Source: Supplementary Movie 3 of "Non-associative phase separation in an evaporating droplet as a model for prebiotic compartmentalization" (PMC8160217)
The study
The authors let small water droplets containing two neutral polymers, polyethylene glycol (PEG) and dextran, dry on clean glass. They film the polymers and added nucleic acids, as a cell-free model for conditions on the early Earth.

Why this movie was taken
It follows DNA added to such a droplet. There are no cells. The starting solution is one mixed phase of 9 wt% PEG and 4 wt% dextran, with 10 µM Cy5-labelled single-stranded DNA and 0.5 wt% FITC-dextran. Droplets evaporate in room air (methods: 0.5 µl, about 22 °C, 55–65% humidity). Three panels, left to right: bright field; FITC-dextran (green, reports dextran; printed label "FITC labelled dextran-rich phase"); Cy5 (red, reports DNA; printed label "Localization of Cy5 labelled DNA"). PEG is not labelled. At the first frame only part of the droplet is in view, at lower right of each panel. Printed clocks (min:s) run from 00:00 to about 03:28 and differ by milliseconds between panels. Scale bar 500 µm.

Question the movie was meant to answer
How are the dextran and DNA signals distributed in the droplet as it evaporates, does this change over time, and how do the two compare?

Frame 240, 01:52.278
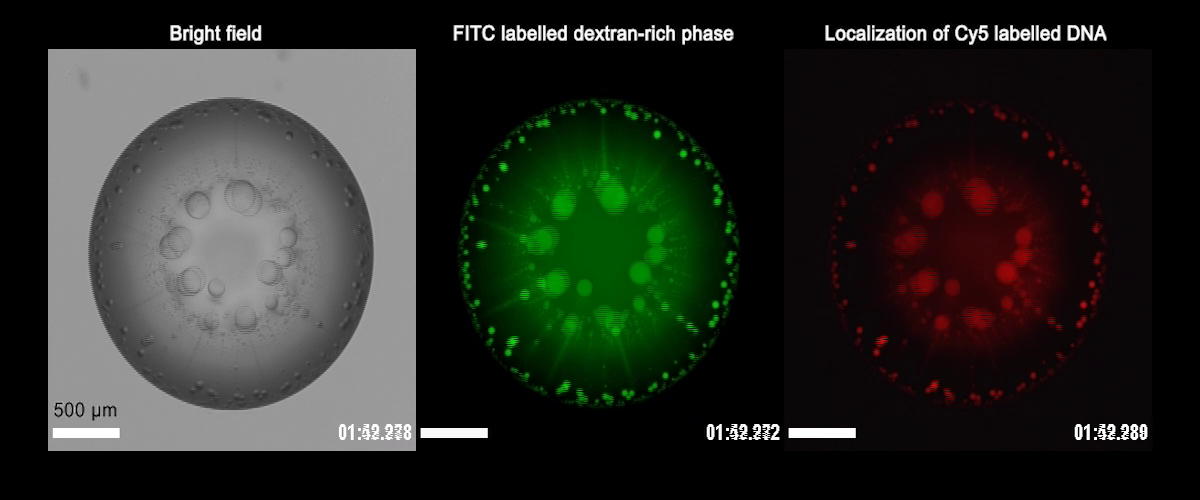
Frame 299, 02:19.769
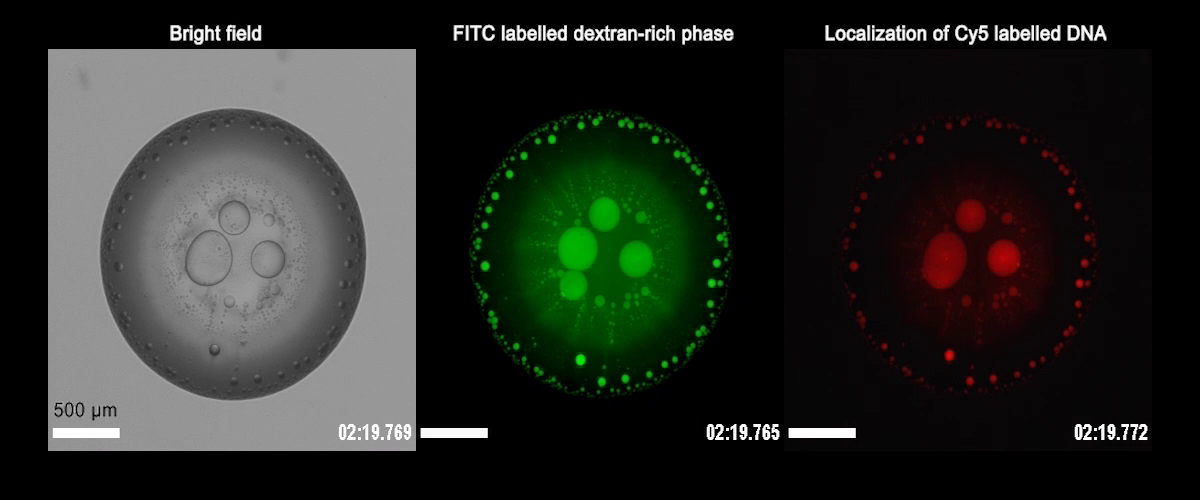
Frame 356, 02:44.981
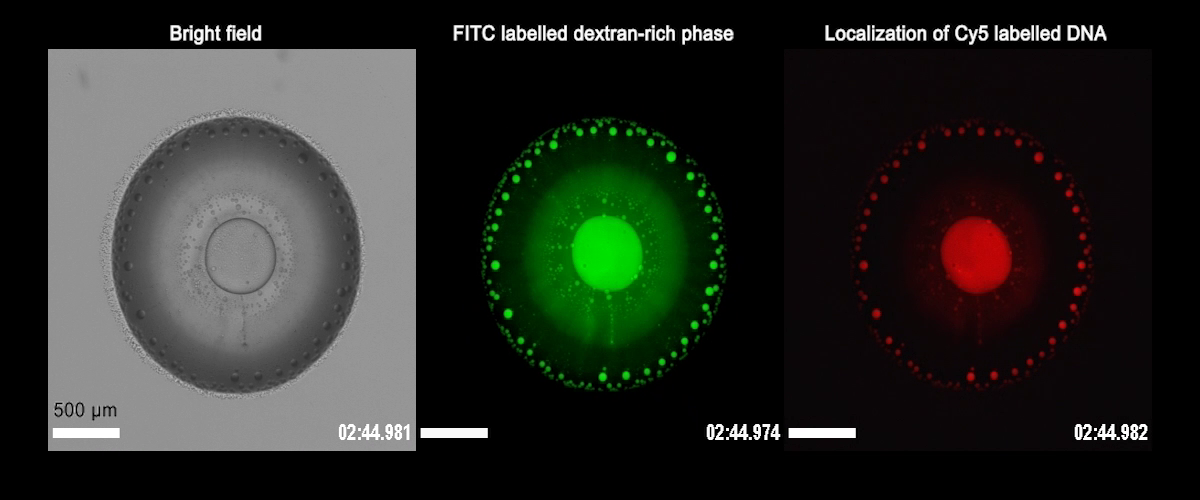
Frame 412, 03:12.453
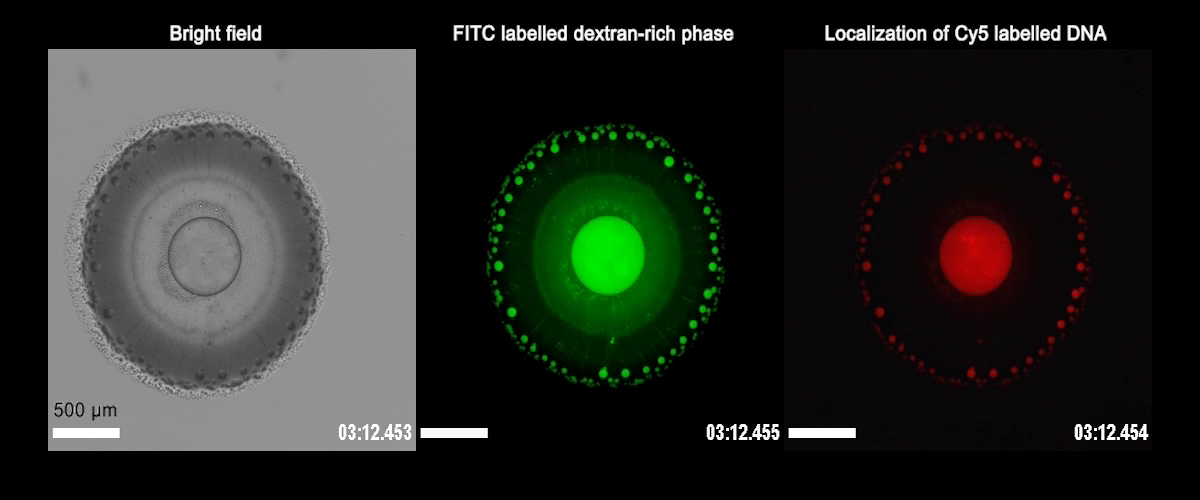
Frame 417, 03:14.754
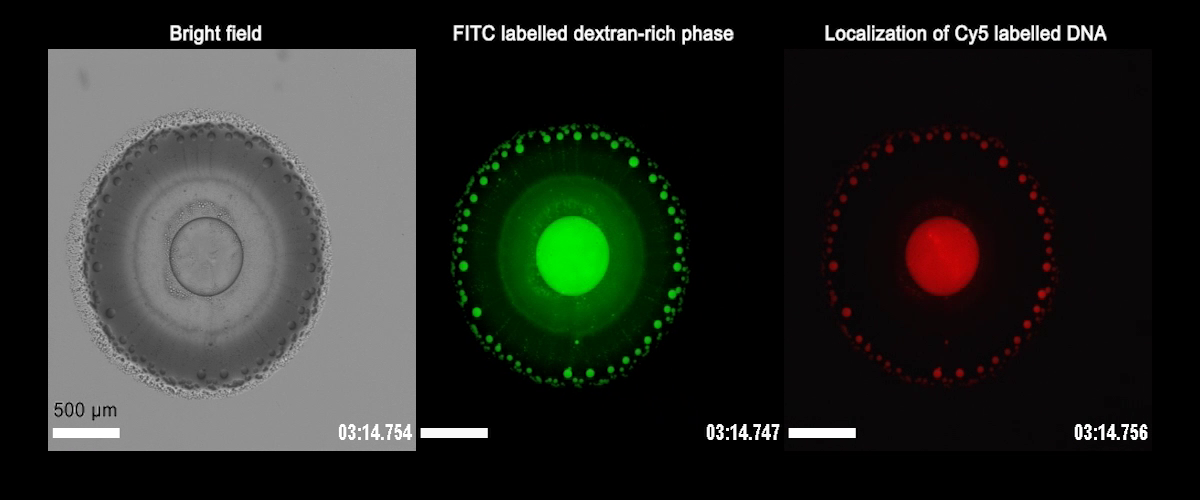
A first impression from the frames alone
Total projected area of the large domains stays nearly constant as about ten become one: they fuse like flat discs, not spheres. Seen in frames: rough widths read from the close-ups give a summed width × height of about 11,000 close-up pixel units for about eleven domains (frame 244), about 11,400–11,700 for six (270, 283), about 11,000 for three or four (296, 308), and 11,300–11,900 for the single body (334–360). Geometry: spheres, or caps of fixed shape, fusing at constant volume would lose projected area at each merger. The four bodies at frame 296 would give a body about one fifth narrower than the one seen. Matching the observed width with spheres would need roughly a doubling of volume in about 25 s, and no such supply is visible. The dextran signal is also flat across each body and similar in large and small ones at one time. Inference: the domains are probably pancakes whose thickness is set by the thinning droplet, so they fill the space between glass and air surface or lie as flat lenses. This would make late coalescence and mixing quasi-two-dimensional, and it would change how DNA content is read from brightness. The notes treat the domains as simple round liquid bodies and do not test volume against area.

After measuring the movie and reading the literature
Late polymer domains merge as flat discs
As the drying droplet thins, its large dextran-rich blobs merge with almost no loss of visible area, so they behave as flattened bodies rather than balls; the paper's own supplement already labels late blobs as cylinder-shaped.

When a mixed PEG-dextran droplet dries, dextran-rich domains carrying the DNA drift inward and merge into one central body. The first reader saw that the visible area of the large domains hardly changes as about ten become one, and inferred that they are flat.

The observation holds. On clean exposures (the file repeats and blends real images), summed area is about 4,190 px2 for ten domains at frame 242, 3,740 for four at frame 296 and 4,200 for one at frame 359. If they were spheres, total volume would have to rise 2.2-fold between frames 296 and 345.

Single fusions are the sharper test. All five large fusions at frames 287-336 kept 90-98% of parental area, where spheres would keep 79-84%; an automatic rule agreed in 4 of 4 at the standard outline, and in 4 of 6 at a lower one. In a droplet without DNA (Movie 2), 3 of 3 late fusions kept 96-104%. Two droplets were measured, no more.

Earlier fusions lose more, but less clearly than I first thought. My hand-picked five looked nearly sphere-like; the automatic list of thirteen gives a median volume exponent of 1.22 (disc 1, sphere 1.5), with 5 of 13 already closer to discs. Flattening is therefore gradual, and I do not claim a sharp switch. Also against my reading, one unmerged late domain grew 12-13% over frames 306-316, which could hide some loss in one fusion.

Other signs agree with flattening. Imaging is widefield, yet brightness depends weakly on size and the final body has a flat profile. By the authors' side-view data a similar droplet is about 90-115 um high at this stage, whereas the bodies are about 190 to 530 um wide. Balls of that width cannot fit.

What is seen is area, brightness and width. Thickness is not seen. That droplet height sets it is the likeliest cause, but gravity flattening of a dense, low-tension liquid is untested and not excluded.

The idea is not new. Supplementary Note 2 states that falling droplet height changes the domains from spherical to cylindrical at about 100 s, and Supplementary Fig. 7a labels the periods 'Sphere shape' and 'Cylinder shape'. The first reader's remark that shape was treated as simply round is wrong for the supplement. Only the fusion-by-fusion area test was not found there. Coalescence of confined disc-like drops is also a reviewed subject. This is a sound confirmation of a printed explanation, of low novelty.

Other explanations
1. Gravity-flattened puddles (dense phase, very low interfacial tension), thickness fixed by the capillary length. Also conserves area; not excluded and may act together with confinement. For it: domains are already partly flat early. Untested: needs tension, density and z-stacks. About 23% as main cause.

2. Spheres or fixed-shape caps whose volume supply cancels the loss. Needs 2.2-fold growth in about 25 s, against about 1-2% mean change per exposure in domains without a large fusion; spheres are also too wide for the droplet. About 3%.

3. Spreading as the droplet thins plus swallowed small droplets, masking some loss per fusion. Real; shifts late p to 1.13-1.26 for 4% growth. About 20% that late p is truly above 1.2.

4. Outline, gain or blended-frame artefact. Outline level shifts p by up to about 0.1 but not the late result's side of the midpoint except in 2 of 6 events at level 0.4. About 3%.

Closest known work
Nearest: PMC8160217, the source (opened): the same sphere-to-cylinder change with the same cause, inferred from mean radius against time. Left as new: only the per-fusion area test.

PMC10673007 (opened at matching passages): review of coalescence of confined drops, including quasi-two-dimensional disc drops in Hele-Shaw cells and flat discs on water; same geometry, but the passages concern bridge growth, not evaporating polymer mixtures.

PMC8954583 (opened; no match for thickness, height, flat, coalescence): dextran-PEG droplet evaporation patterns and wettability by its abstract.

PMC4999877 and PMC9317764 (openings only): drops in Hele-Shaw cells.

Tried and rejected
A sharp change from sphere-like to disc-like fusion between frames 272 and 287, suggested by my hand-picked list, was dropped after the automatic list gave p about 1.22 for earlier fusions, 5 of 13 closer to disc. The automatic rule itself missed the 296-306 fusion. Two scripts returned nothing and were replaced. The contrast script stopped after frame 326, so the saturation check was redone in a check. A first Movie 2 segmentation broke up the final body and was replaced. Bright-field fits strayed for touching domains (frame 292).

